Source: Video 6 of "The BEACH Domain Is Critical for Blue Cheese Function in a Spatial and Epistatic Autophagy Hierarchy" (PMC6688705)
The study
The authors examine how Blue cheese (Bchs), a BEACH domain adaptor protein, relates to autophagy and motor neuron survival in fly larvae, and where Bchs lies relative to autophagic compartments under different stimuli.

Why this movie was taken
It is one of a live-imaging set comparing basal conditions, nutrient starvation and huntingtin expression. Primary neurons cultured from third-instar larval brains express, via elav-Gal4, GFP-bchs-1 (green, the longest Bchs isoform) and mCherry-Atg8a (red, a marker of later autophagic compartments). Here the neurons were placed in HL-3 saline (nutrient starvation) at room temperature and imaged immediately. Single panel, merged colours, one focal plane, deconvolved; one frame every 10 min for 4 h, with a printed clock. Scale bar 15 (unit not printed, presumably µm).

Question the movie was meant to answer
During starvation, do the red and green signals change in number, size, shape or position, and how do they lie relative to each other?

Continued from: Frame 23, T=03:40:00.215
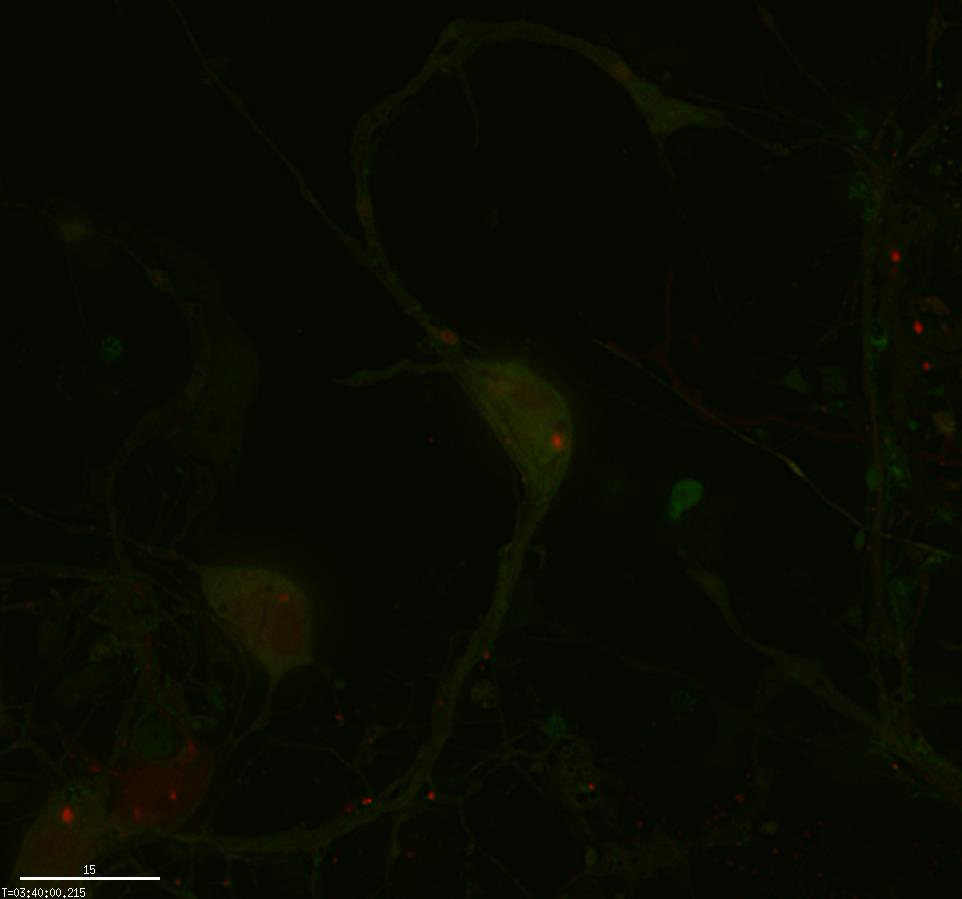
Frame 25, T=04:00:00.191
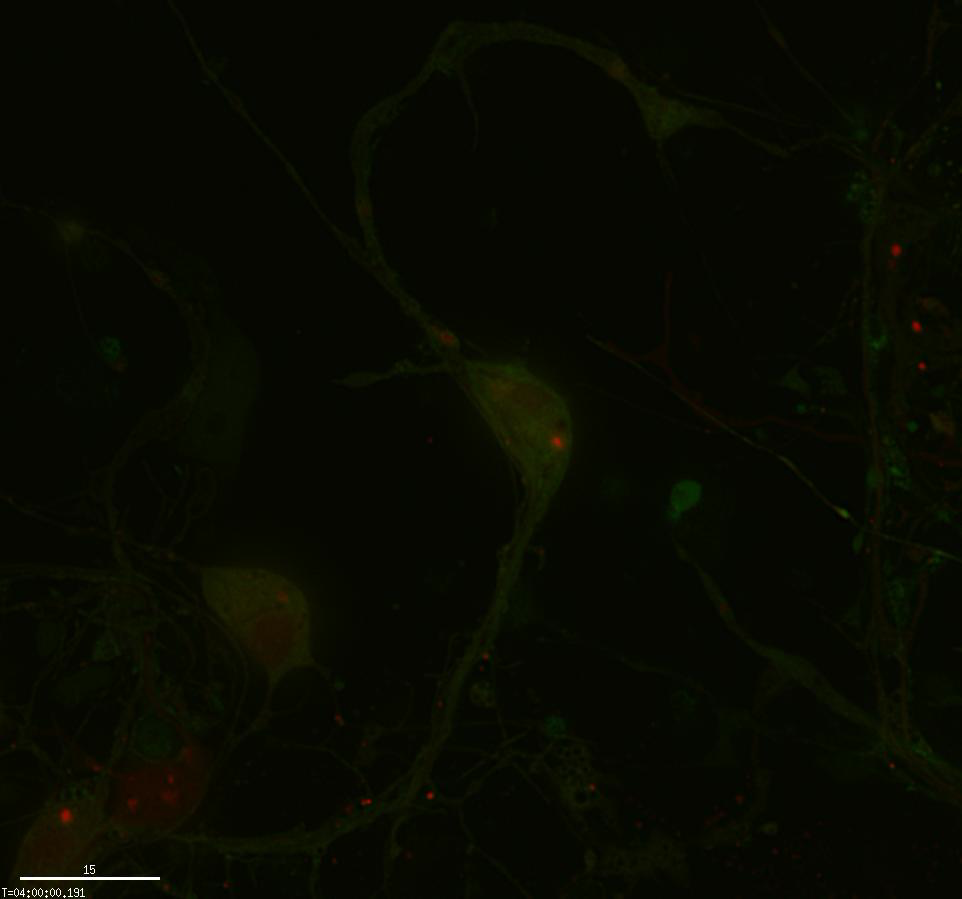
The neurons end four hours of starvation still transporting cytoplasm and rearranging Atg8a compartments, with a local Atg8a gain at the base of the arched neurite but no general surge and no clear gathering of diffuse Bchs onto them. The travelling swelling on the thin neurite stretches and advances only about 1 µm by 230 min, then moves about 6 µm further by 240 min, ending compact near the bundle. Its steady direction but uneven pace favours a stop-and-go varicosity or cytoskeleton-driven wave over a continuous motor run. Bchs and Atg8a travel together there, which shared cytoplasm could explain.

Vacuoles now give the flat region below the central neuron a honeycombed look, and a row of them marks one end of the soma beside the Atg8a-rich neuron. Diffuse Bchs in the central soma is about a quarter below its starting level while diffuse Atg8a is little changed; bleaching or loss of protein could explain this.

Beside the bundle, the bright Atg8a compartment still has a separate dim companion, so my suggested fusion was not completed. The Atg8a-rich neuron's spots become several pieces by 230 min and stay scattered, through redistribution, focus or both. The central edge compartment and the lower bundle's paired puncta hold their places. Stable numbers cannot exclude raised autophagic flux, because formation and degradation could balance.

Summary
Neurons clear worn material through autophagy. Atg8a is lipidated onto forming autophagosomes, which fuse with lysosomes, and Bchs is thought to link cargo to this machinery. Over four hours without nutrients, these neurons mostly kept and rearranged a small set of Atg8a compartments. The central soma's edge compartment persisted throughout, beside a Bchs-poor vacuole from about 50 min, and elongated from 150 min. In the Atg8a-rich neuron, a large compartment moved about 6 µm from the base of a process into the soma between 60 and 110 min, separated into pieces and later scattered. The arched neurite gained Atg8a: a cluster where it joins the central soma appeared from 40 min and brightened until about 160 min, and a weaker spot arose midway along. They may have formed locally or been delivered. Bchs-poor vacuoles became evident from about 50 min and were widespread by 180–240 min. From 200 to 240 min a swelling carrying both markers travelled along a thin neurite. The network stayed continuous. Focus moved into the somata at mid-movie and returned to the neurites by 180 min, so many other apparent gains and losses are uncertain.

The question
The movie answers partly. Atg8a compartments changed position and sometimes shape, but showed no general rise in number. The best comparison is 0–30 min with 180–240 min, when the focal plane is similar: somata still hold few puncta, and the arched neurite shows the convincing local gain, most clearly at its junction with the soma. While that cluster brightened several-fold in the deeper plane, the nearby edge compartment stayed almost constant, so focus alone does not explain it. Bchs stayed diffuse in somata, without clear enrichment on Atg8a compartments; a few faint foci carry both signals but are near the resolution of the compressed movie. In companion movies of the set the marker does form many distinct Bchs puncta in somata, so their scarcity here is probably real, although conditions and processing may differ. Diffuse Bchs in three somata ended about a quarter to a third dimmer, while diffuse Atg8a barely changed; bleaching of GFP, loss of Bchs and remaining focal differences cannot be separated. Bright Bchs spots at mid-movie belong to the compact extracellular-looking body and lack obvious Atg8a. The markers share the travelling swelling, but common cytoplasm could explain that. Without a matched unstarved control or flux measurement, starvation's effect remains unproven, and weak or brief recruitment could be missed.

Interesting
First, Atg8a compartments moved into or gathered near somata: one travelled soma-ward in the Atg8a-rich neuron, and a cluster built up where the arched neurite meets the central soma. I am confident of both changes, but not of their cause. Mammalian autophagosomes travel by dynein to the soma (PMC11455771), but at these intervals transport, local formation and slow drift of a cluster look alike. Imaging every few seconds, with dynein inhibition and a lysosomal dye, would separate them.

Second, vacuoles excluding Bchs appeared in somata and neurites, and a flat region below the central neuron became honeycombed. It was nearly smooth at 0 min in a similar plane, which makes a focus-only explanation unlikely. Swollen endolysosomes, ER or saline stress are possible. Lysosome and ER markers, and saline with nutrients restored, would test this.

Third, a thin neurite moved a swelling about 17 µm toward the bundle in 40 min, in uneven steps, slower than the 2–3 µm/min reported for actin waves in mammalian neurons (PMC4805541). It could be a slow cytoskeletal wave, a varicosity or a stop-and-go organelle cluster. Membrane, actin and microtubule markers with motor or actin inhibitors would test this. The four-hour persistence of the central edge compartment also suggests a slowly cleared store; tandem GFP-mCherry-Atg8a, in neurons without GFP-Bchs, would test its acidity.

